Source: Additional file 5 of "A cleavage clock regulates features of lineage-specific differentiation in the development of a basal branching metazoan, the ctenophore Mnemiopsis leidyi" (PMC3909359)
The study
The authors stop cell division in early embryos of the ctenophore Mnemiopsis leidyi with cytochalasin B, which blocks actin polymerization and so cytokinesis but not nuclear division. They then ask what the arrested cells (blastomeres) can still do hours later. In normal embryos, cell types such as comb plate cells, which carry motile compound cilia, and light-producing photocytes become visible about 9 h after fertilization.

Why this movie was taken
It is one of several live recordings of cleavage-arrested embryos. It is a single-panel, unlabelled DIC (transmitted light) movie, with no fluorescent marker. The rounded bodies are the arrested blastomeres of one embryo. The stage of arrest is not stated for this specimen; eight cells are visible in the frames, which would fit the 8-cell stage, but this is unsure. Live imaging of this kind was done at five to ten images per second; the exact interval, age of the embryo and scale are not given.

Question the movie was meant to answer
Do cells of a cleavage-arrested embryo show any visible sign of differentiation, in their form or in any movement, and if so, which cells and where?

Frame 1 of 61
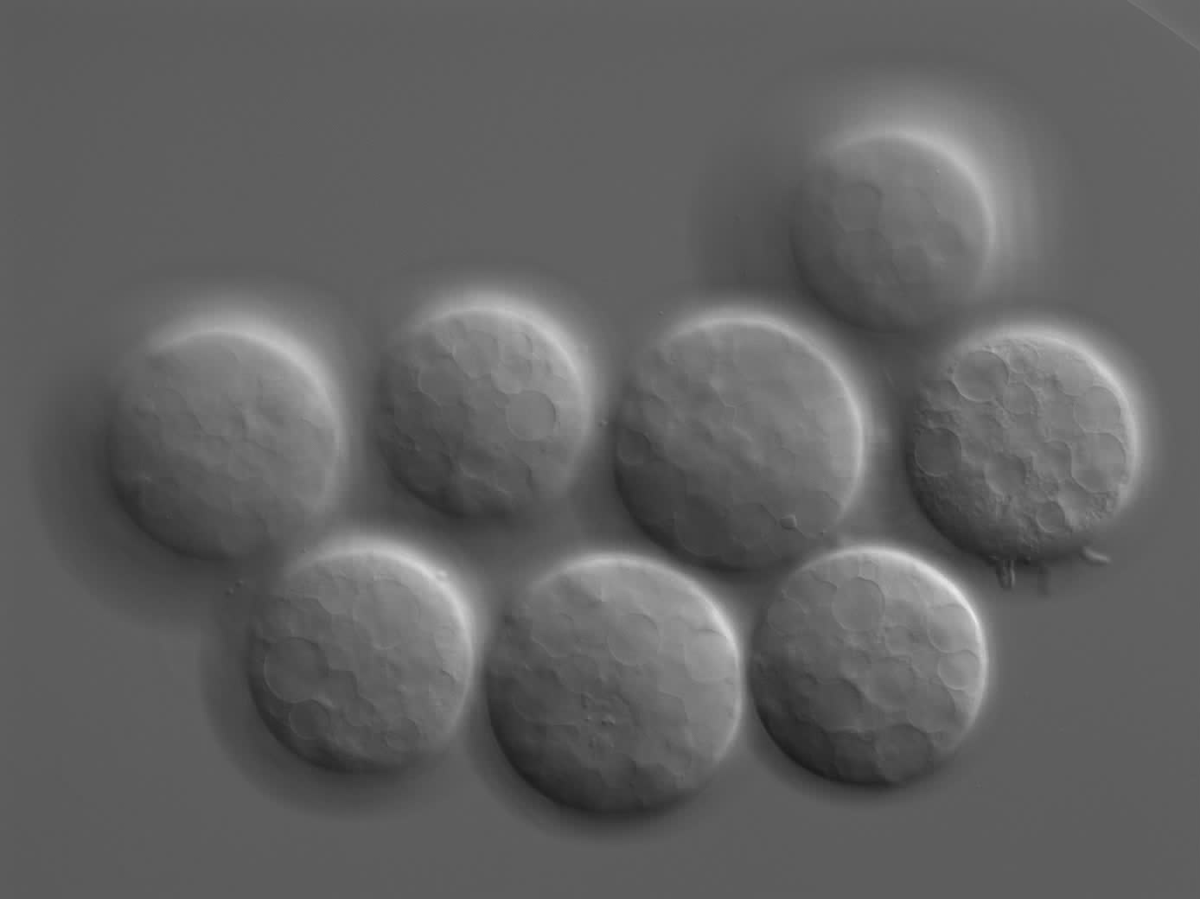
These are the blastomeres of one ctenophore embryo, held apart from normal development by cytochalasin B. The drug stops actin assembly, so no contractile ring can split the cells, although their nuclei can go on dividing. Normally, fixed early cleavages give blastomeres different fates: in other work on *Mnemiopsis*, the E lineage is the main source of comb plate cells, whose many long cilia beat together as paddles, while the M lineage makes photocytes. The experiment asks whether those fates can still be carried out without further cell division, probably by determinants already partitioned into each cell.

Eight cells are visible, consistent with arrest at the 8-cell stage. They lie as smooth, nearly separate spheres, as expected if weakened cortical actin and adhesion no longer hold them in a compact embryo. Rounded inclusions, most likely yolk, fill their cytoplasm, and their unequal sizes do not reveal which are E or M cells.

One cell already differs: the blastomere at the end of the row, below the out-of-focus cell, bears several short, finger-like projections clustered along one side of its surface. These are probably cilia, perhaps compound comb plate cilia, but surface protrusions or attached fragments remain possible. A still frame cannot show beating, so movement is the next test.

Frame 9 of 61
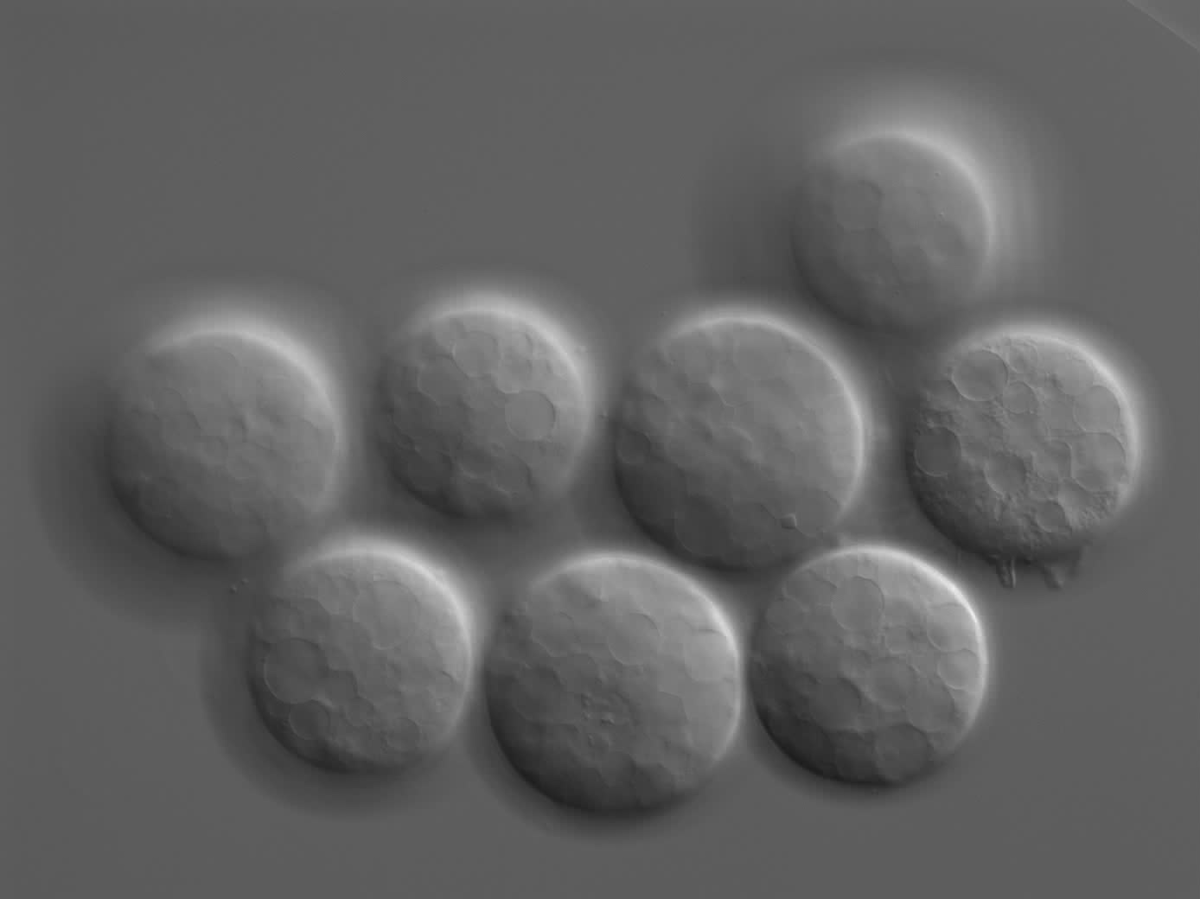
The blastomere at the end of the row is beating its projections, which makes them almost certainly motile cilia and settles most of the doubt left by the first still. A pair nearer the neighbouring blastomere folds against the cell at frames 2 and 8 and is out again one image later, while the farthest cilium tilts along the surface at 1, 4 and 7 and stands out in between. Neighbouring cilia are often at different angles, so they are not beating as one unit. Passive drift is unlikely, since the bases stay fixed, and actin-based protrusions should be suppressed by the drug.

Ciliary bending is driven by dynein sliding microtubules, so it can work without actin polymerization. Their thickness suggests bundled, compound cilia like those of comb plates, and an E-lineage identity is therefore probable but unproven. Some cilia are smeared into a fan within one image, so strokes are fast relative to the recording, and beat frequency and direction remain open.

A much fainter filament changes shape in the gap facing the large neighbour, probably another cilium of the same cell out of focus. The other seven cells show no clear projections of their own, though cilia out of focus could be missed.

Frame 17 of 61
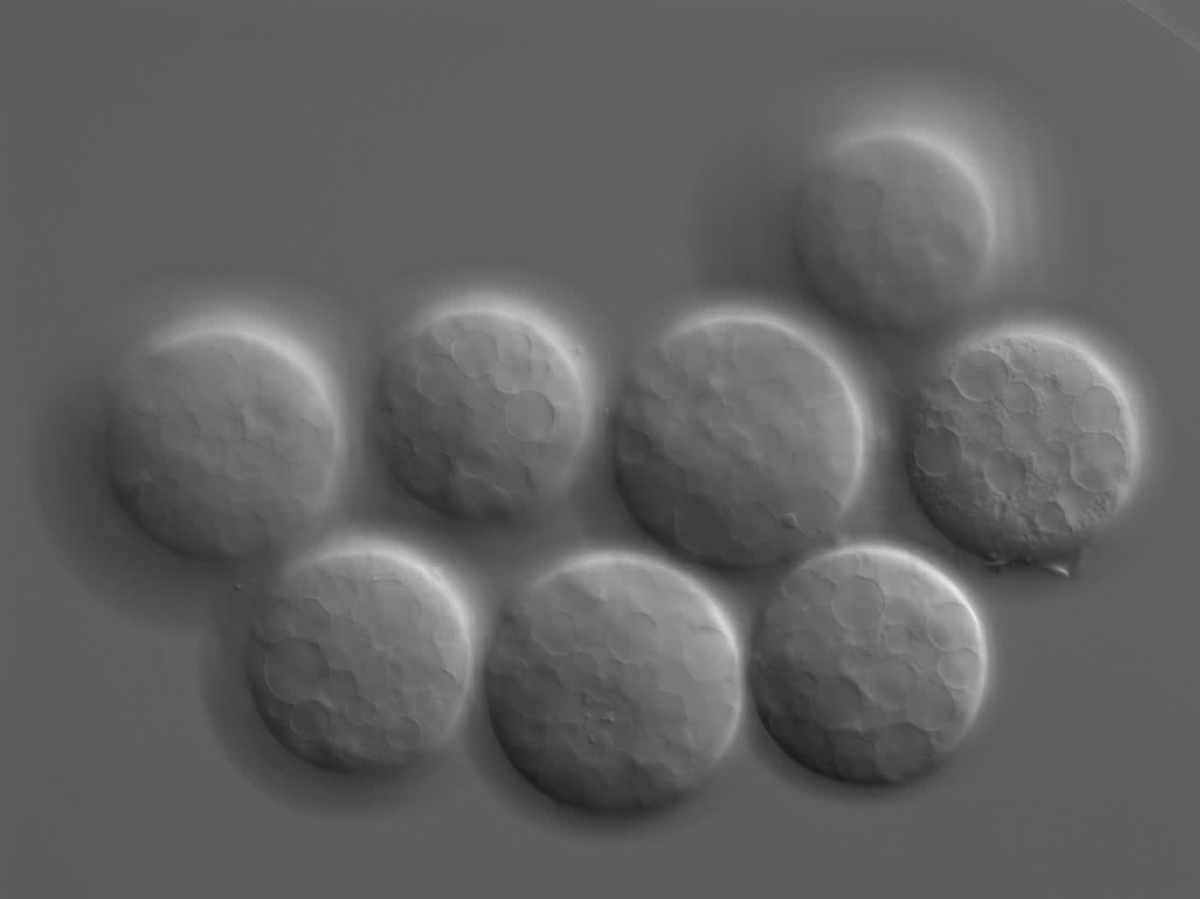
The ciliated blastomere keeps beating, but its cilia do not all follow the same rhythm. The pair nearer the neighbouring blastomere stands almost straight out from frame 9 to 16, then lies nearly flat against the cell at 17. The next cilium along leans outward at first, then stays tilted away from the pair in every image from 13 to 17, while the farthest cilium stands out except at 12 and 16. The two members of the pair keep a similar posture, so coupling may be local, with the separate groups beating out of step.

The pair may be pausing between strokes. In adult *Pleurobrachia*, comb cilia beat in bursts separated by inhibited periods, so intermittent strokes are plausible here. However, comb cilia in adult ctenophores can reach 20 to 40 beats per second (PMC10272528), and a fast beat sampled at similar phases would also look like a pause. Poor coordination could reflect cilia growing in scattered patches of an undivided cell, rather than packed into one aligned plate. A faint filament bends into an arc at 11, 15 and 16 on the flank facing the large neighbour, probably rooted on this cell, which fits scattered growth.

The other seven blastomeres stay round and show no clear cilia of their own in this focal plane.

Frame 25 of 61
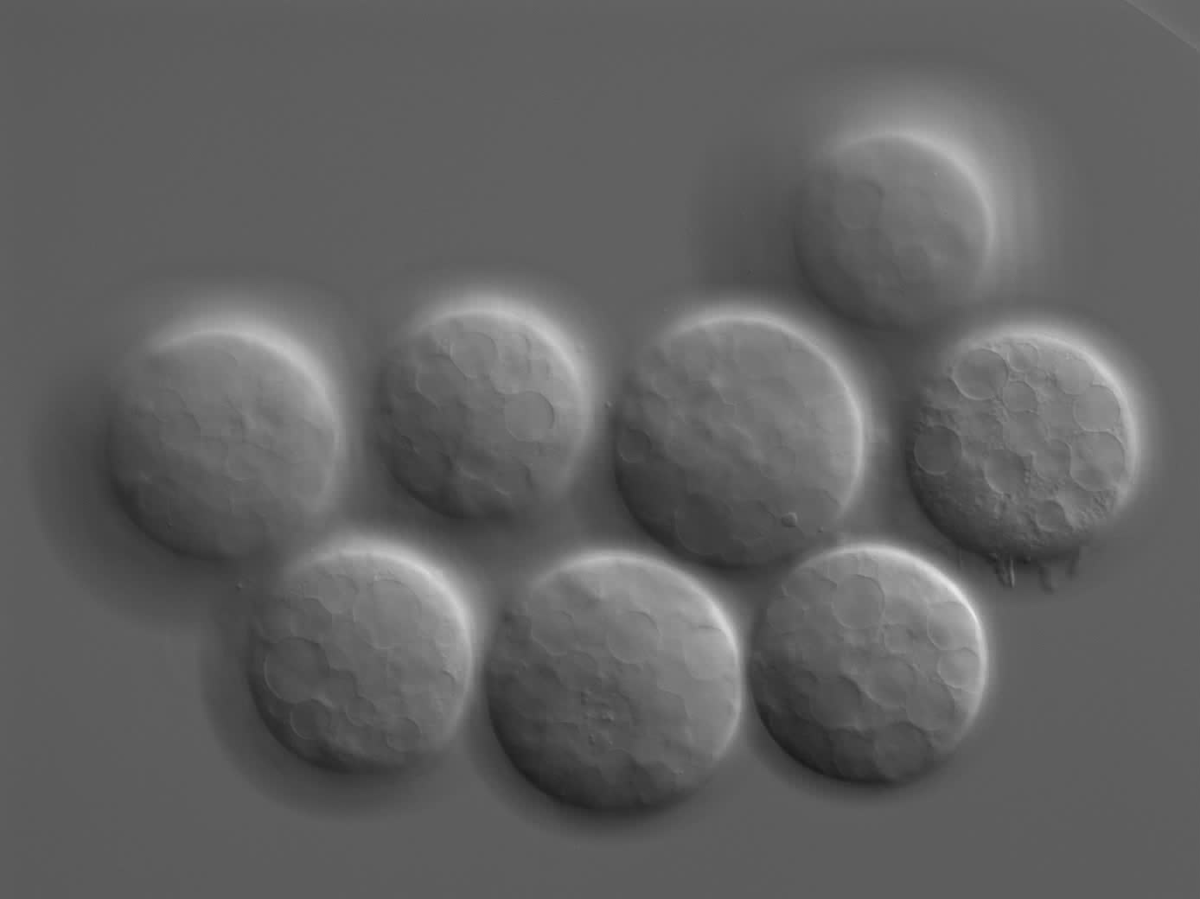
The ciliated blastomere folds its pair of cilia twice in this interval, which makes long pauses less certain. The pair lies flat at frame 17, still leans toward the neighbouring blastomere at 18 and 19, stands upright from 20 to 23, folds again at 24 and is out at 25. The other two cilia follow different schedules: the nearer one is tilted away from the pair until 19 and outward from 20 on, while the farthest is tilted at 18 and from 20 to 22, lying closest to the cell at 22, then stands out from 23 to 25. At 20 to 22 these two neighbours hold different postures, which supports separate local rhythms.

The fold at 24 is complete and reversed within one image either side, so whole strokes could fall between images. The upright spells may be true rests, or a fast beat caught at similar phases; this recording cannot separate them. Dynein is probably activated separately in each group, perhaps through local calcium entry or mechanical coupling between adjacent cilia.

The cell hardly moves despite the beating, so these few uncoordinated cilia probably generate little net thrust, or the cell is held by the substrate. The other seven blastomeres show no visible cilia of their own.

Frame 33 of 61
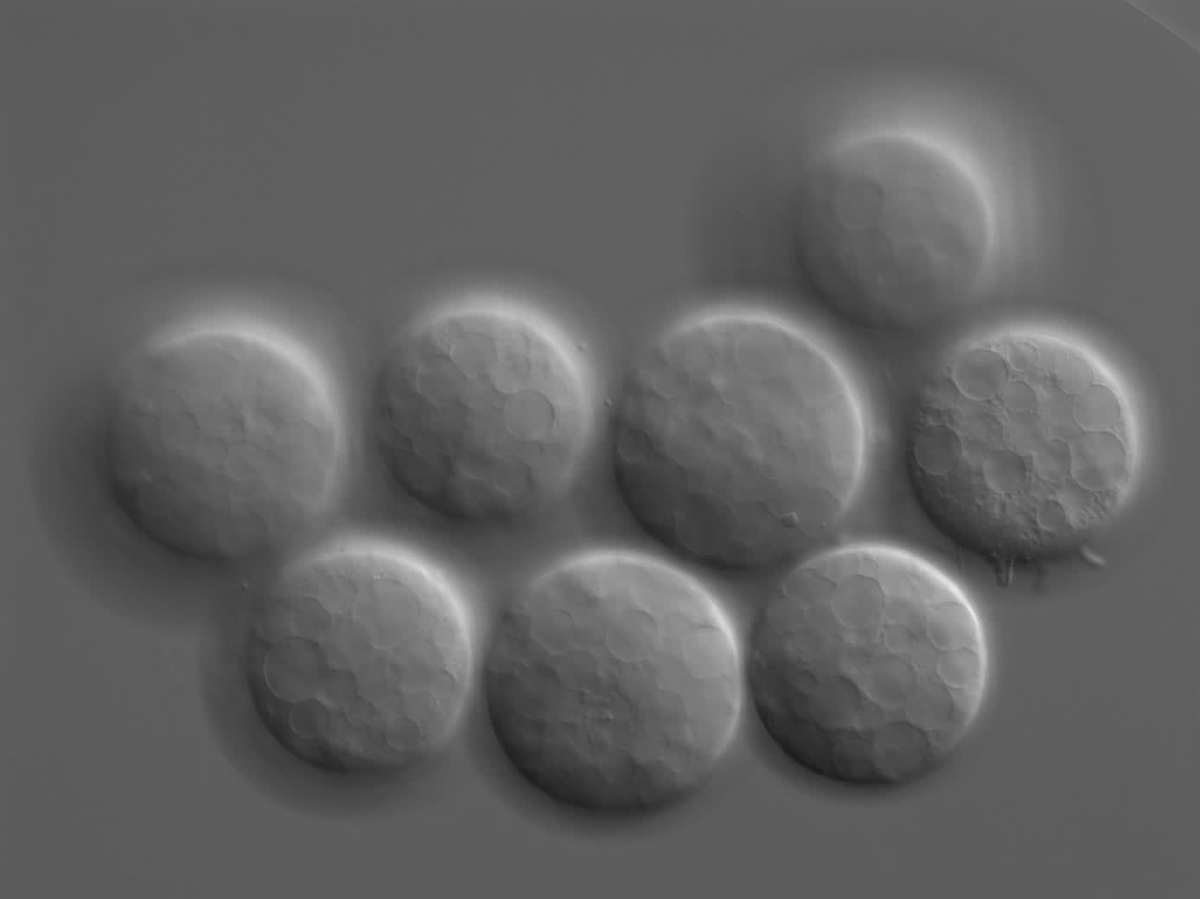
The ciliated blastomere flattens its pair of cilia once more, while the farther cilia go through more changes of posture, so the groups probably fire separately. The pair stands upright through frame 29, lies against the surface at 30, and is out again at 31. This resembles the single-image fold at 24, so the folding stroke is brief, but whether the upright spells are rests or an undersampled fast beat stays open.

The nearer of the two farther cilia tilts along the surface at 26, stands out at 27, tilts again at 28 and 29, and flips out at 30, back at 31 and out at 32 and 33. Its outer neighbour stays outstretched through 31 and tilts only at 32 and 33, just when the nearer one is out. The two therefore beat independently of each other as well as of the pair.

The pair folds toward the neighbouring blastomere while the others fold away from it. Their basal bodies may therefore lack a shared orientation, unlike the aligned cilia of a normal comb plate; opposing strokes would partly cancel, helping explain why the cell hardly moves.

The other blastomeres show no visible cilia of their own.

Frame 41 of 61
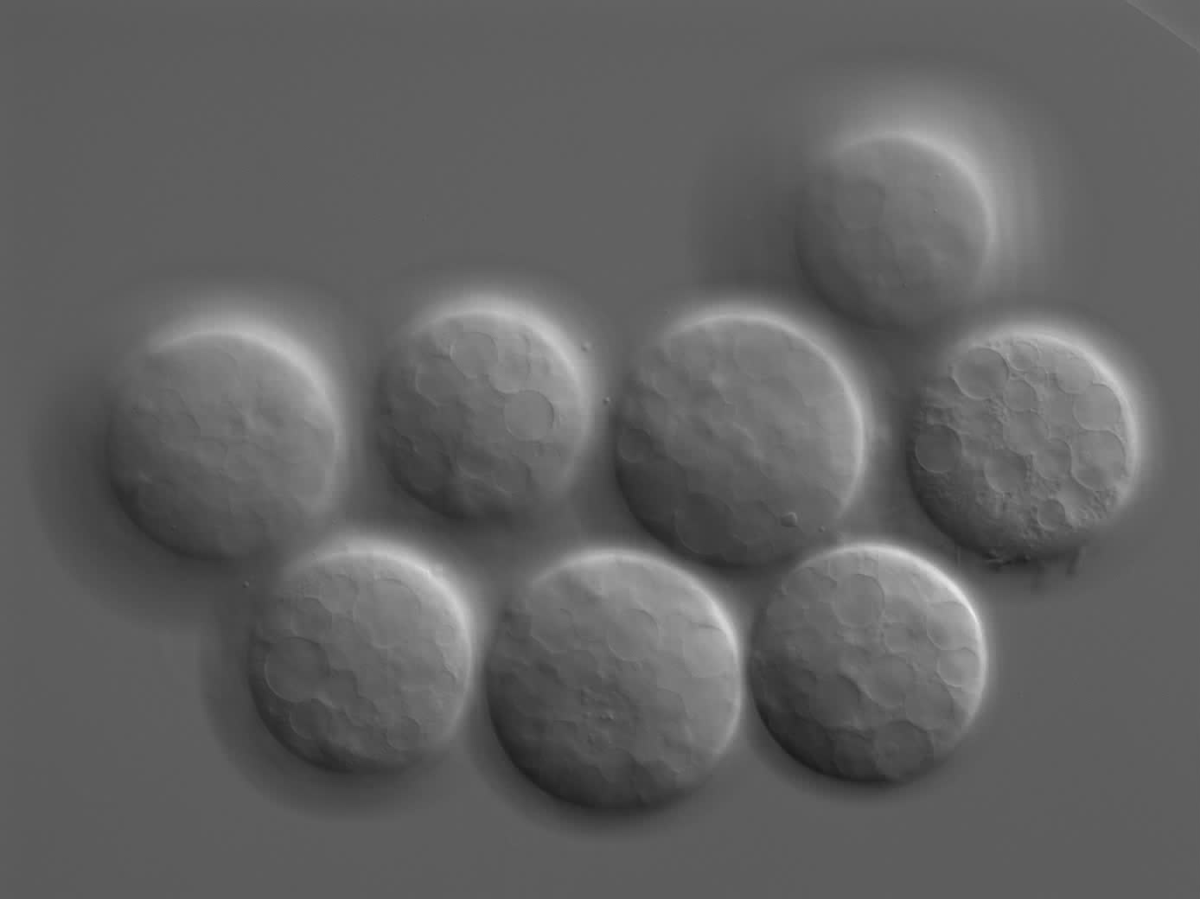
The ciliated blastomere now folds its pair of cilia more often, so the long pauses suggested earlier look less like a fixed rhythm. The pair is upright at frame 34, flat at 36, out again at 37 and 38, and flat at both 40 and 41. The cell's beat may be irregular or speeding up, perhaps through fluctuating calcium or membrane potential, but a fast beat sampled too slowly could produce the same sequence.

The farther cilia point outward at frame 34, tilt away from the pair from 36 to 38, and stand out again by 41. At 36 both groups are folded, in opposite directions, while at 41 only the pair is, so they keep no constant phase relationship. Even the two farther cilia differ at frames 33 and 40, which suggests that each has its own local dynein rhythm, with weak coupling between them.

The other seven blastomeres remain without visible cilia or shape change.

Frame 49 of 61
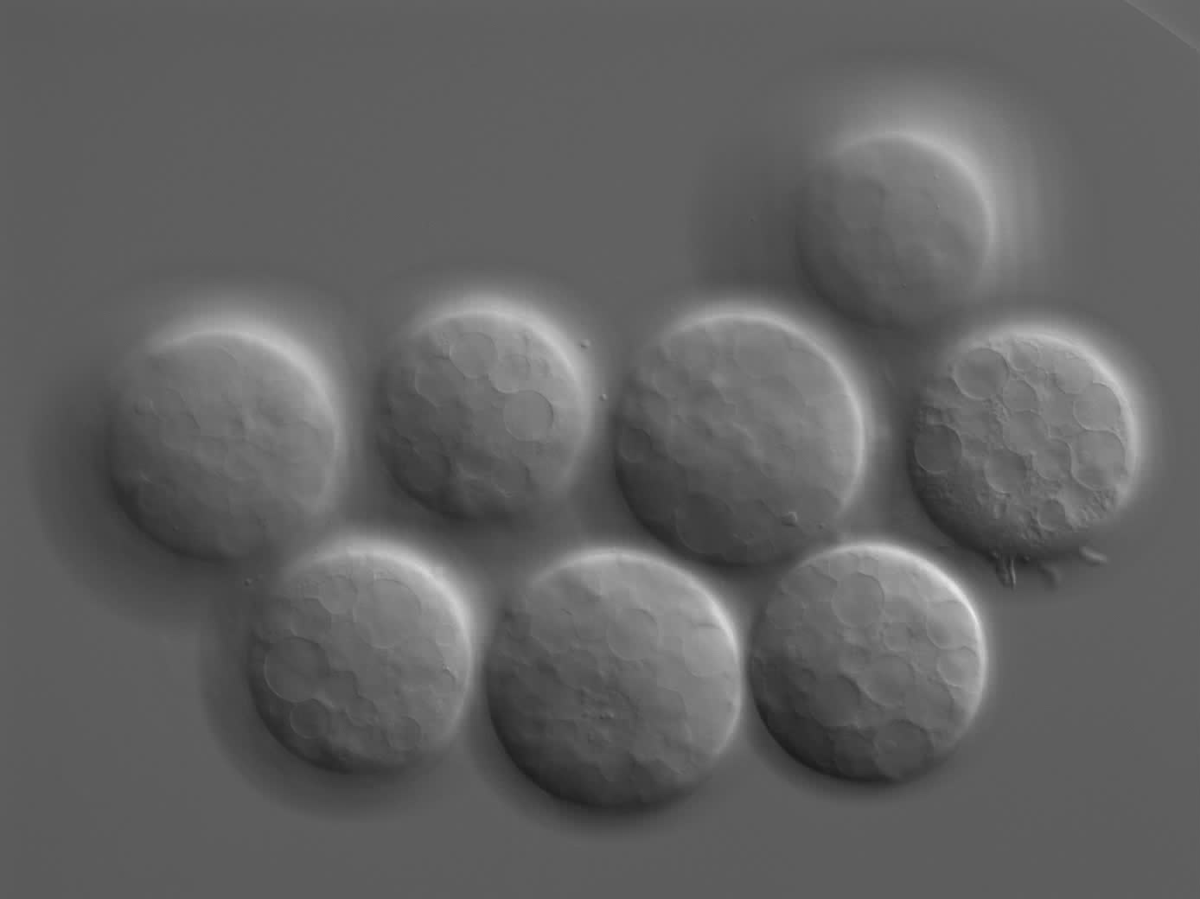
The ciliated blastomere keeps an uneven beat, so it is better described as irregular than as speeding up. Its pair of cilia, flat at frame 41, is out at 42 and 43, folded at 44, upright at 45 and 46, leaning toward the neighbouring blastomere at 47, and upright again at 48 and 49. The lean at 47 is probably part of another stroke caught in passing, so this stretch is not a clear quiet phase. Fluctuating calcium or membrane potential could drive uneven strokes, but this is a guess, and strokes between images could be missed.

The two farther cilia are both tilted away from the pair at 43, both outstretched from 44 to 46, and both tilted again at 47 and 48, while the pair changes on a different schedule. A single cell-wide signal forcing one stroke in every cilium is therefore unlikely, although a shared signal could still set overall excitability. At 42 and 49 the farthest cilium is strongly tilted while its neighbour points more outward, so even these two agree only part of the time, again suggesting weak coupling.

The other seven blastomeres still show no clear sign of ciliation.

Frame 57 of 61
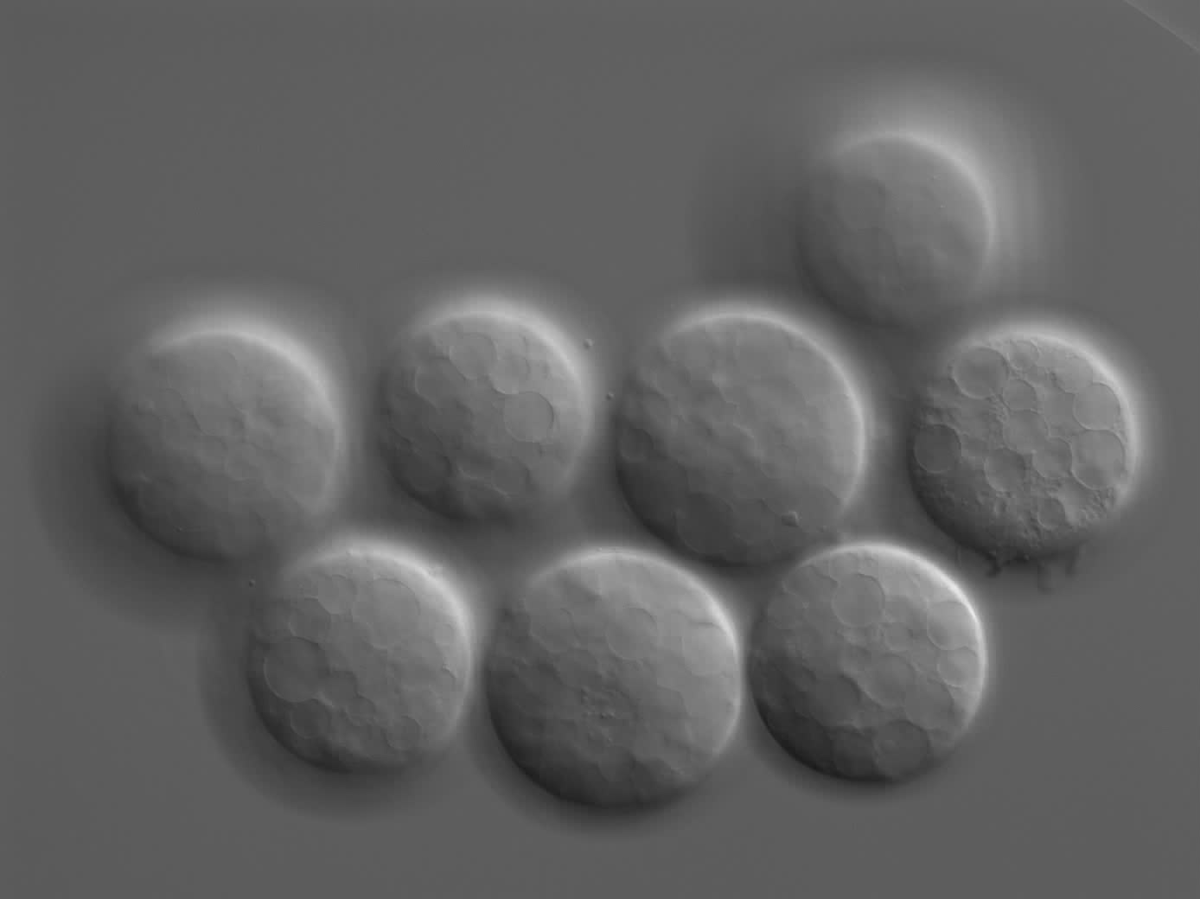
The ciliated blastomere now switches its pair of cilia between two postures on almost every image: upright at frame 49, flat at 50, upright at 51, flat at 52, upright at 53, flat at 54 and upright at 55, then leaning at 56 and folded at 57. Such alternation means the pair beats at least about once every two images, and a faster beat sampled near the same two phases would look identical. If these are consecutive images at five to ten per second, a fold from 53 to 54 takes at most about 0.2 s, a speed that fits dynein-driven bending. The cell may have sped up its strokes, perhaps through calcium or membrane potential, or the beat may only have slipped relative to the sampling.

The farther cilia do not alternate with it. The nearer one points outward from 50 to 52, tilts away at 53, and is out again by 55, while the farthest is tilted from 49 to 51, out from 52 to 55, and partly tilted at 56. Since they neither follow the pair nor oppose it consistently, coupling through the shared cytoplasm or the water is probably weak.

The other seven blastomeres remain without visible cilia of their own, so motile differentiation is still clear in only one cell.

